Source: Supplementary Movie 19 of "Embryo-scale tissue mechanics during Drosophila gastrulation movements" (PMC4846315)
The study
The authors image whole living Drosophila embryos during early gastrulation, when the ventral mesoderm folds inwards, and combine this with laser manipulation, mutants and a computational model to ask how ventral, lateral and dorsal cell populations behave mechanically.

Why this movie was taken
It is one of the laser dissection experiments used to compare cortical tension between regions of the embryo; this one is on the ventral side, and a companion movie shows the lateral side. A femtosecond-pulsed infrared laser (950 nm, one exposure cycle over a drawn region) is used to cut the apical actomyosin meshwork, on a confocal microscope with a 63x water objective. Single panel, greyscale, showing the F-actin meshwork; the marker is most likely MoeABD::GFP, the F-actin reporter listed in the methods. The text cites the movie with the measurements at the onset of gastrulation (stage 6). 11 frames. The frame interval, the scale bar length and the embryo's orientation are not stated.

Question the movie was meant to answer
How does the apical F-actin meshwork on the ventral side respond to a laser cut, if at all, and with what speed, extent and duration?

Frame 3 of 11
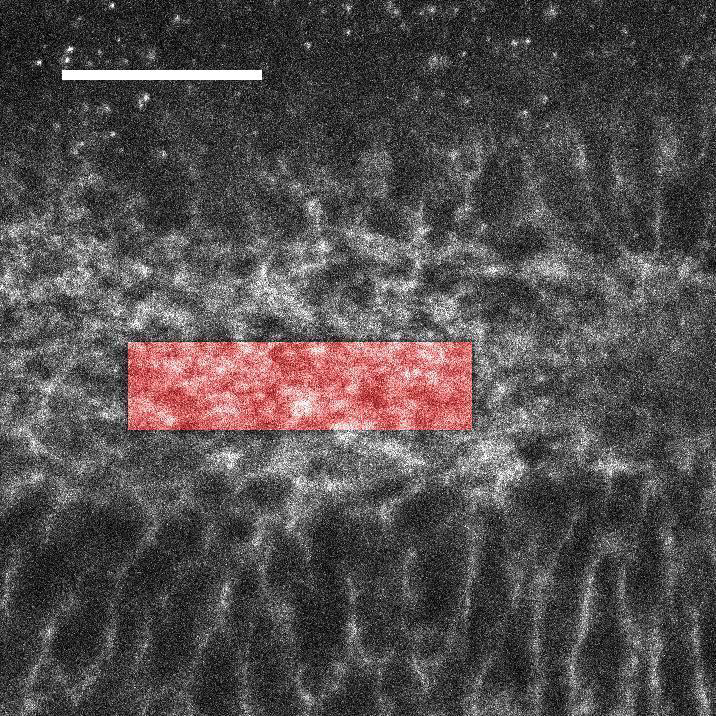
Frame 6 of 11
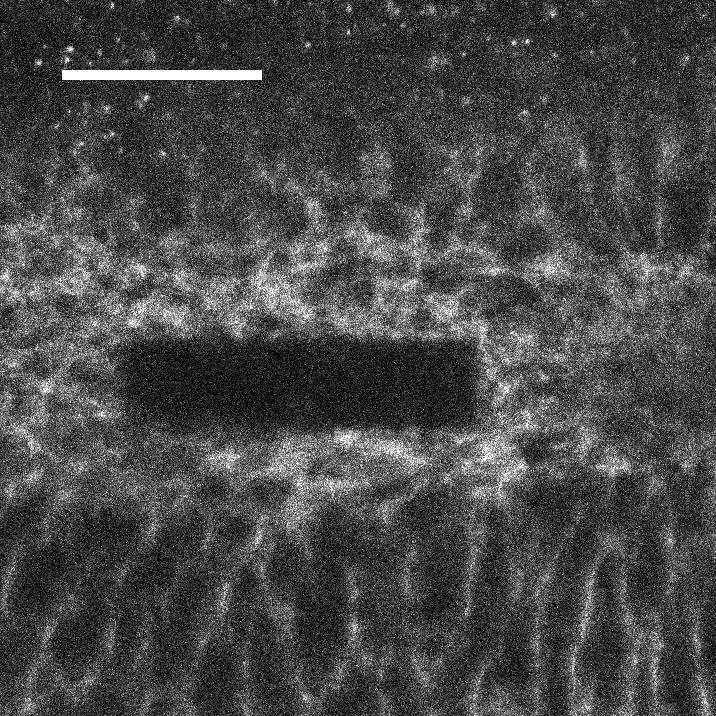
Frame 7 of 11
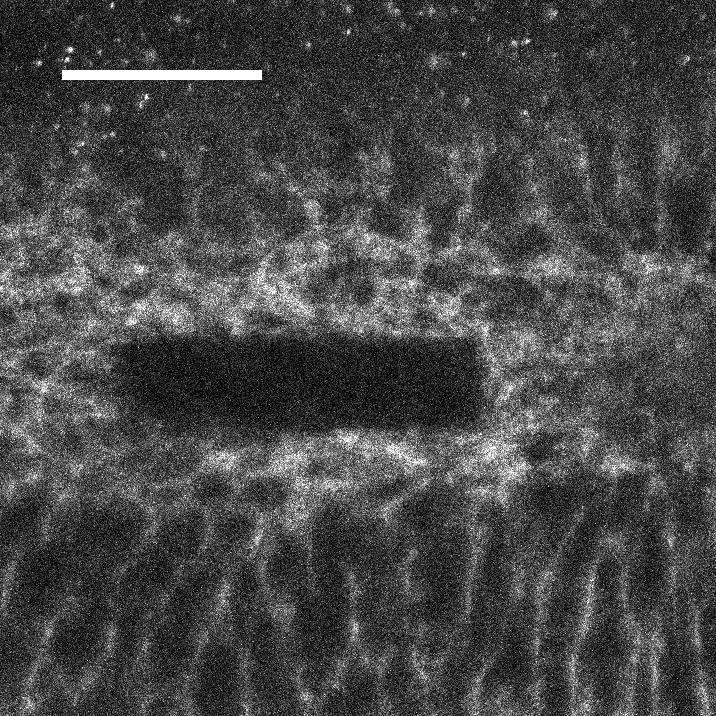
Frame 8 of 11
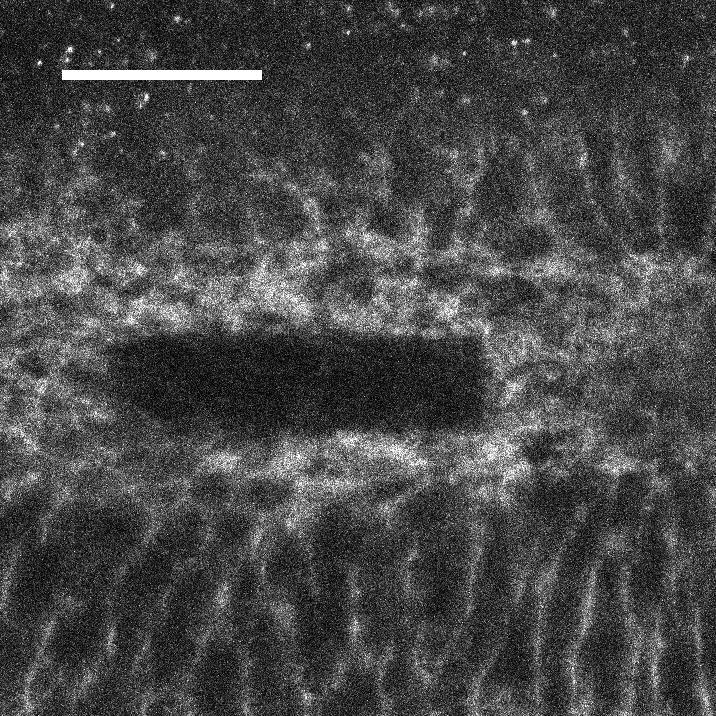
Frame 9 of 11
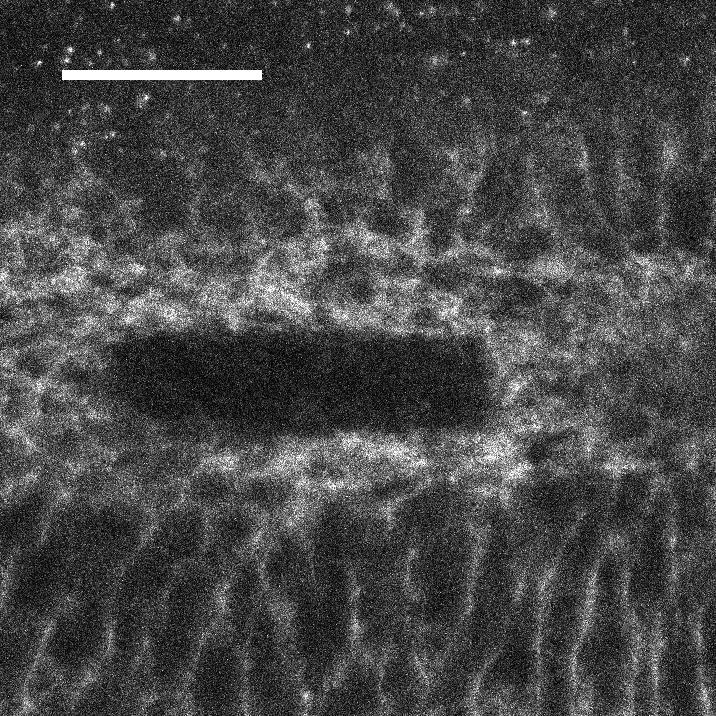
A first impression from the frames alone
The cut patch enlarges by a similar proportion along and across the band, more like a stretched patch than an opening slit. Seen: from the pre-cut image, actin beyond the ends separates by about a tenth of the strip's length, and actin along the long edges by about a quarter as much. The drawn strip is roughly four times longer than wide, so both amount to about a tenth of the relevant dimension. The notes stress mainly lengthwise opening, which is true of displacement but not of strain. Established: a long slit under equal tension opens mostly across its width, so proportional opening still differs from a simple slit. Inference: the targeted cells may keep membranes and junctions, lose apical contractility, and be pulled out by neighbours as a soft but connected patch. Anisotropic tension acting on a true hole is the competing reading.

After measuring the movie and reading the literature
Cut furrow patch grows alike in both directions
In one fly embryo, a laser-cut strip on the belly lengthened by about 14% and widened by about 18% at its edges, which fits stronger tension along the embryo than across it and does not show whether the cut cells stay joined.

The tests that could settle the cause are missing: a membrane marker, turned or round cuts, an uncut baseline and a second embryo. What follows concerns one ventral cut in one embryo.

Seen: the cut strip does not open like a slit. Actin tracked outside it and extrapolated to the drawn edge shows length growing 14.1±0.5% and width 18.5±1.2% by the last frame. Patches 20-42 px out give 12.6 and 10.5%. The first reader's observation is confirmed as similar, not equal, strain at the edge. Vitelline dots stay still and a synthetic 3% stretch is recovered.

Measurements against a simple reading: at the first post-cut image, unextrapolated opening is mainly lengthwise (3.4 against 0.7-2.1%), and at 42-82 px the final values are 10.6 and 3.0%. Frame 3 is most likely already post-cut, with the pre-cut strip pasted over it, so frame 1 is the only reference.

One lateral cut, in different tissue, opened 91% across and about 1% along, then narrowed. A slit-like opening can therefore be seen with this kind of cut.

Inferred: in a pre-stressed elastic sheet under equal tension, a patch no stiffer than its neighbours should strain at least 3 times more across than along, and a hole 4.4 times or more depending on drag. Softening a connected patch moves further from the data. Stronger lengthwise tension is the best explanation, about 80%, and is already known in this tissue: recoil is about twofold faster along AP, and round wounds become AP-long. A patch 5-10 times stiffer than its surroundings under equal tension would also fit.

Whether the patch is connected cannot be told. Hole and patch fit the field equally well. With the published twofold bias the model favours a patch about as stiff as its neighbours; a hole needs a bias of about 3.4-6.7. None of the models reproduces how fast widening fades with distance unless background convergence is added. Later work reports that infrared cuts of this network preserve and dilate the apical membrane, but that was not tested in this movie.

The source paper plots recoil only across the strip. Its ventral values may therefore sample the lower-tension direction (inference). What is left as new is small: near-equal edge strains of one rectangular ventral cut, a further case of known tension anisotropy.

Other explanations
1. True hole with stronger anisotropy (about 40%): ratio 1-1.25 needs tension ratio 5.8-6.7 without drag, 3.4-5.8 with drag. Field fits do not exclude it: R2 differs by at most about 0.015 among hole, 0.3 and equal stiffness.
2. Soft connected patch under isotropic tension, the bare form of the first reader's idea (under 5%): predicts about 5-8 at stiffness 0.3-0.5.
3. Patch stiffened by the laser, isotropic tension (about 10%): fits at 5-10 times stiffness; no independent support.
4. Furrow movement contributing to the signal: probable in part. Lengthwise spread and transverse convergence extend past 80 px, and one pre-cut image gives no baseline. It would inflate length and hide widening. As the sole cause about 5%, because displacement diverges from the cut edges.
5. Bleaching, drift or focus alone (about 3%): tracked actin outside moves up to 25 px while vitelline dots stay still.
6. Near-equality is a coincidence of the 3.65 aspect: consistent with an anisotropy model; needs a turned strip.

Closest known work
PMC5440693 (Chanet 2017, opened by passages) is nearest: same tissue, line and circular laser cuts, AP recoil about twofold DV, round wounds AP-long. Same cause; differs in cut shape and in having no along/across strain comparison on a rectangle.
PMC9187723 (Fierling 2022, opened): infrared femtosecond cuts across the ventral band; network recoils, apical membrane preserved and dilates, then recovers (5 embryos); model AP tension twice DV. Already states the intact-membrane idea.
PMC5371431 (opened): C. elegans cut-opening shape read as stress in an elastic plane.
PMC10366990 (opened): recoil protocol, no ventral strain result.
Left as new: the near-equal edge strains of one rectangular ventral cut.

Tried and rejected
Choosing hole or patch from the displacement field: R2 nearly equal for stiffness 0.001 to 10. Tension ratio as a measurement: the fitted value runs from 6.8 (hole) to 1.8 (equal stiffness) and, without background strain, from 2.2 to 65 depending on frame and model. Decay with distance as a discriminator: no model matched. Lateral near-edge tracking: templates lost, negative values discarded. My earlier lateral length figure of about +10% was not upheld by half-maximum measurement (+1%). Speeds: no frame interval. Searches found no along/across strain comparison for a rectangular ventral cut.

